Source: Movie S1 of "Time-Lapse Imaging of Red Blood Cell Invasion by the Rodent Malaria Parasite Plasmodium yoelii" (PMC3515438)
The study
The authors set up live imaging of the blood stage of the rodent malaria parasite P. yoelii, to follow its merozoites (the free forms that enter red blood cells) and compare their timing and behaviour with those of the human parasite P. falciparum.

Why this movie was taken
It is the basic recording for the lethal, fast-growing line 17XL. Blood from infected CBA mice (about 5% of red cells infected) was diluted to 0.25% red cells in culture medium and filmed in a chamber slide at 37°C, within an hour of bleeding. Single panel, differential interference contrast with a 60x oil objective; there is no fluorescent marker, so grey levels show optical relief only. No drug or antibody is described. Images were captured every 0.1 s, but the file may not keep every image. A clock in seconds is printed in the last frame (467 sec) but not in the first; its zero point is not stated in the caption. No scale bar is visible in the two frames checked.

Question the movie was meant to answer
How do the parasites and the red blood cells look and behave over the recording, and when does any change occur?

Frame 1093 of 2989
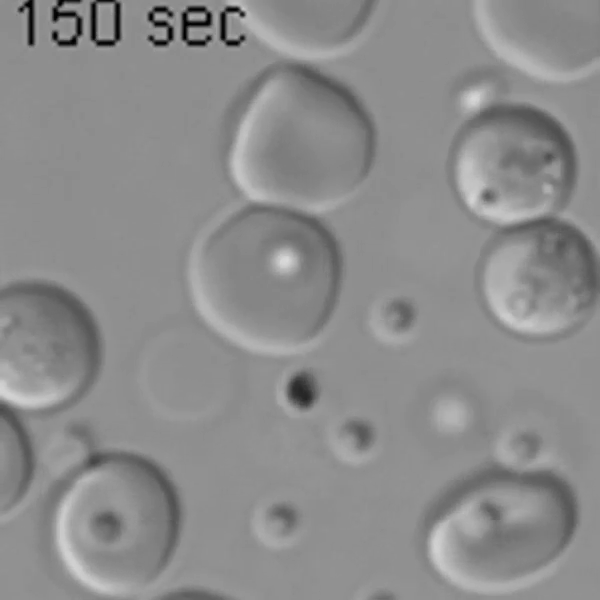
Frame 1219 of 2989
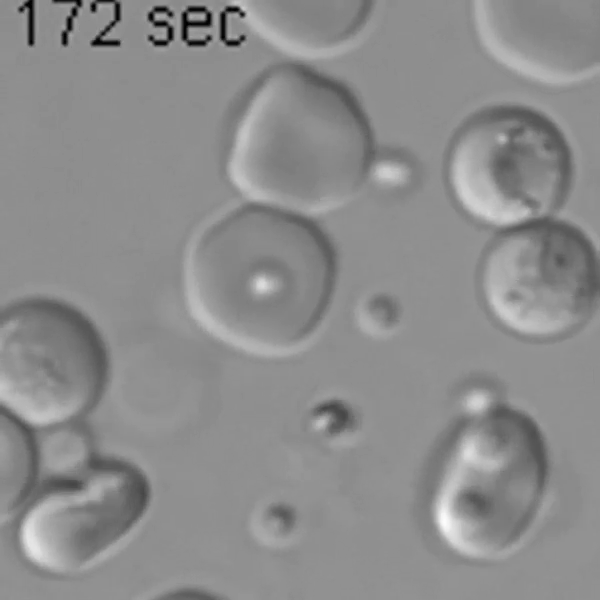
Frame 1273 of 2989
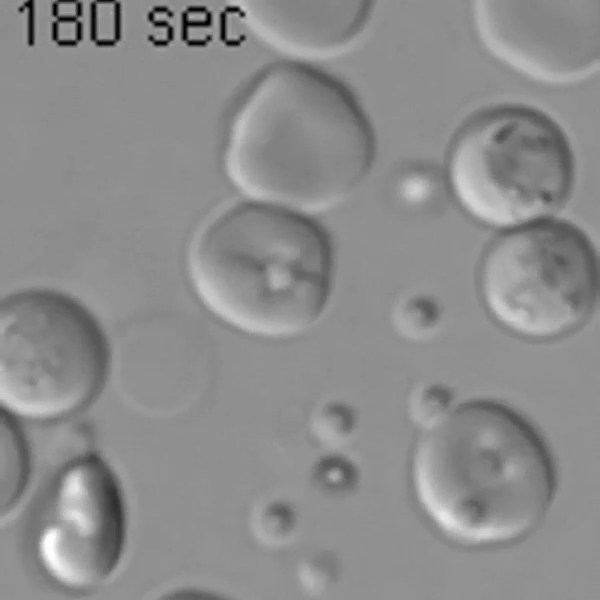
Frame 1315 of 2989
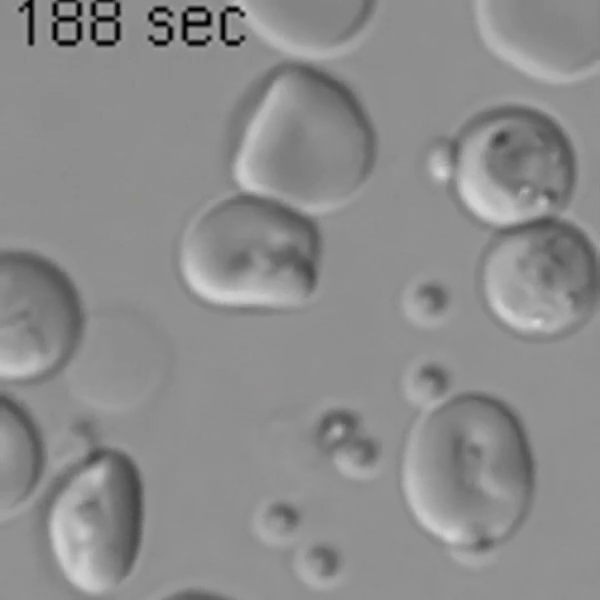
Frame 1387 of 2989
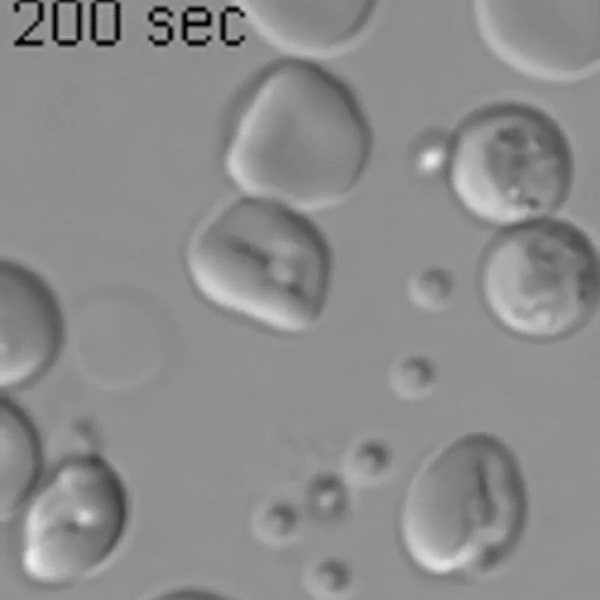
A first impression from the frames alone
A merozoite seems to shuttle between two cells for nearly four minutes, then attacks a cell it had already touched. Seen: one pale merozoite lies at the uppermost cell's rim at 139 s and 168-172 s without deforming it. A similar body is on or near the older infected cell in most sampled frames at 150-154 s and 180-367 s. By the notes it reaches the uppermost cell at 373-375 s, and that cell is strongly folded by 381 s. Inference: if this is one parasite, the same merozoite and host had a harmless contact and then a violent one 200 s later. The limiting step would then be parasite readiness, orientation or contact site rather than host choice, and the parasite would still be able to attack more than six minutes after egress. The central cell fits: a merozoite, probably the same one, roams on it for about 100 s before creasing starts at 179 s.

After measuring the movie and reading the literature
Malaria parasite brushes a cell, later invades it
One free malaria parasite wandered between three red cells for about four minutes, lay against one of them without visible effect at 139-172 seconds, then dented and entered that same cell about 200 seconds later.

What cannot be tested comes first: this label-free movie does not show membrane contact, apical angle or calcium, so why the parasite attacked when it did is open.

Within that limit the observation holds. The clock starts at rupture of the infected cell. From about 129 s I followed one merozoite in every available frame, 0.83 s apart, until it entered the uppermost cell. A tracker agreed apart from a brief slip, with no step larger than about one merozoite diameter, and the other nearby merozoites were seen separately.

The parasite made three early visits to the uppermost cell's rim (139-141, 162-164 and 171-172 s) and at least two to a third cell the first reader missed (243-282 s). None of the five led to a fold. It reached the uppermost cell again at about 373 s, dented it at 376-378 s, and folding peaked at 383 s, with a texture index of 16.3 against about 3 at 140 s. Early rim movement was at most 0.2 um, within drift and optical halo, against up to about 0.6 um later. The junction merozoite did not cause the fold.

Several results weaken the case. Early on the parasite is a defocused spot and may sometimes have missed the cell, although it is similarly bright at the late arrival. The texture index also rises when other bodies cross the cell. The central cell's merozoite, offered as a parallel, is not clean: that cell creased briefly at 66-69 s as it arrived, before lasting creasing at 179 s. In Movie S2 the one merozoite I tracked touched its target at about 250 and 262 s, left, re-attached at about 280 s and creased it by about 293 s. That leaves two clean cases, selected for trackability, and no rate.

Shuttling need not be directed. Away from the older cell, spread is nearly linear in time, with a diffusion coefficient of 0.12-0.16 um2/s; before 180 s it is somewhat faster, so flow or motility is not excluded.

A harmless contact with a cell later invaded argues against fixed host unsuitability, but not between readiness, orientation, chance and a changed host.

Much is known. The source reports 17XL invasion up to 445 s, and Fig 4E shows the central-cell merozoite at its cell at 120 s before attack at 180 s. It describes failed contacts for flat, immature merozoites only. Weak contacts before invasion are scored in P. knowlesi, and repeat contacts with one cell are counted in P. falciparum. What is left is a tracked P. yoelii example, with 200 s between contact and attack.

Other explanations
1. Early contacts not real (parasite above the focal plane or a fraction of a micron away): about 35% for any one contact, about 15-20% for all. For: bright defocused spot; no rim response. Against: close apposition at 171-172 s; similar brightness at the late arrival; S2.
2. Time-dependent maturation (about 30%; can coexist with the best explanation). For: the paper finds rounding by about 60 s, and its earliest invasive 17XL attachment is 142 s, so the first contact at 139-141 s falls at the edge of that range. Against: shape change should be complete by then, and a sibling committed at 179 s.
3. The host cell changed (about 10%). For: its neighbour was invaded and crenated; another merozoite lay on it at 159-164 s. Against: outline looked little changed until 376-378 s.
4. Different merozoites (about 4%). Against: no gap by eye, steps at most one diameter, other bodies seen separately.
5. The junction merozoite caused the folding (about 3%). Against: first dent is at the arriving merozoite.
6. Directed motility between cells (about 10%). For: faster-than-linear spread before 180 s. Against: near-linear spread away from the older cell over the whole track.

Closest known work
Nearest: PMC10393984 (opened; P. knowlesi, 2023) scores 'intermediate interactions' by merozoites that later invade, finds deformation comparable to that of non-invaders, and says merozoites frequently contact many human red cells before commitment. Same: weak contacts precede the committed one by the same parasite. Differs: species, 0-200 s window, gliding.
PMC4344246 (opened; P. falciparum, 2015) counts unique and total contacts before invasion because 'the same erythrocyte may be contacted more than once', has a score-0 contact class, and links strong deformation to invasion. Differs: 85% of 3D7 merozoites invade the first cell they meet; contacts without definite deformation or adhesion were discounted in the success-rate analysis.
PMC13212327 (opened; review): gliding and its dependence on substrate. PMC6033891 (opened): little in the passages matched. PMC3515438 (source, opened).
Left as new: a tracked P. yoelii example of harmless contact then invasion of the same cell, with about 200 s between.

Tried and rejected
A first fold and rim measurement and contact-gap table used wrong cell centres and were discarded; redone in checks.
Tracing the merozoite back before frame 961: a body leaves the central cell at about 69 s and may be the same one seen over the uppermost cell at 94-104 and 125-129 s, but faint stretches do not secure identity. If it is the same, it was present at the brief creasing of the central cell at 66-69 s.
The central-cell merozoite was dropped as a clean repeat because of that creasing.
Contact times are approximate (every fifth frame). The third cell was judged by eye only.

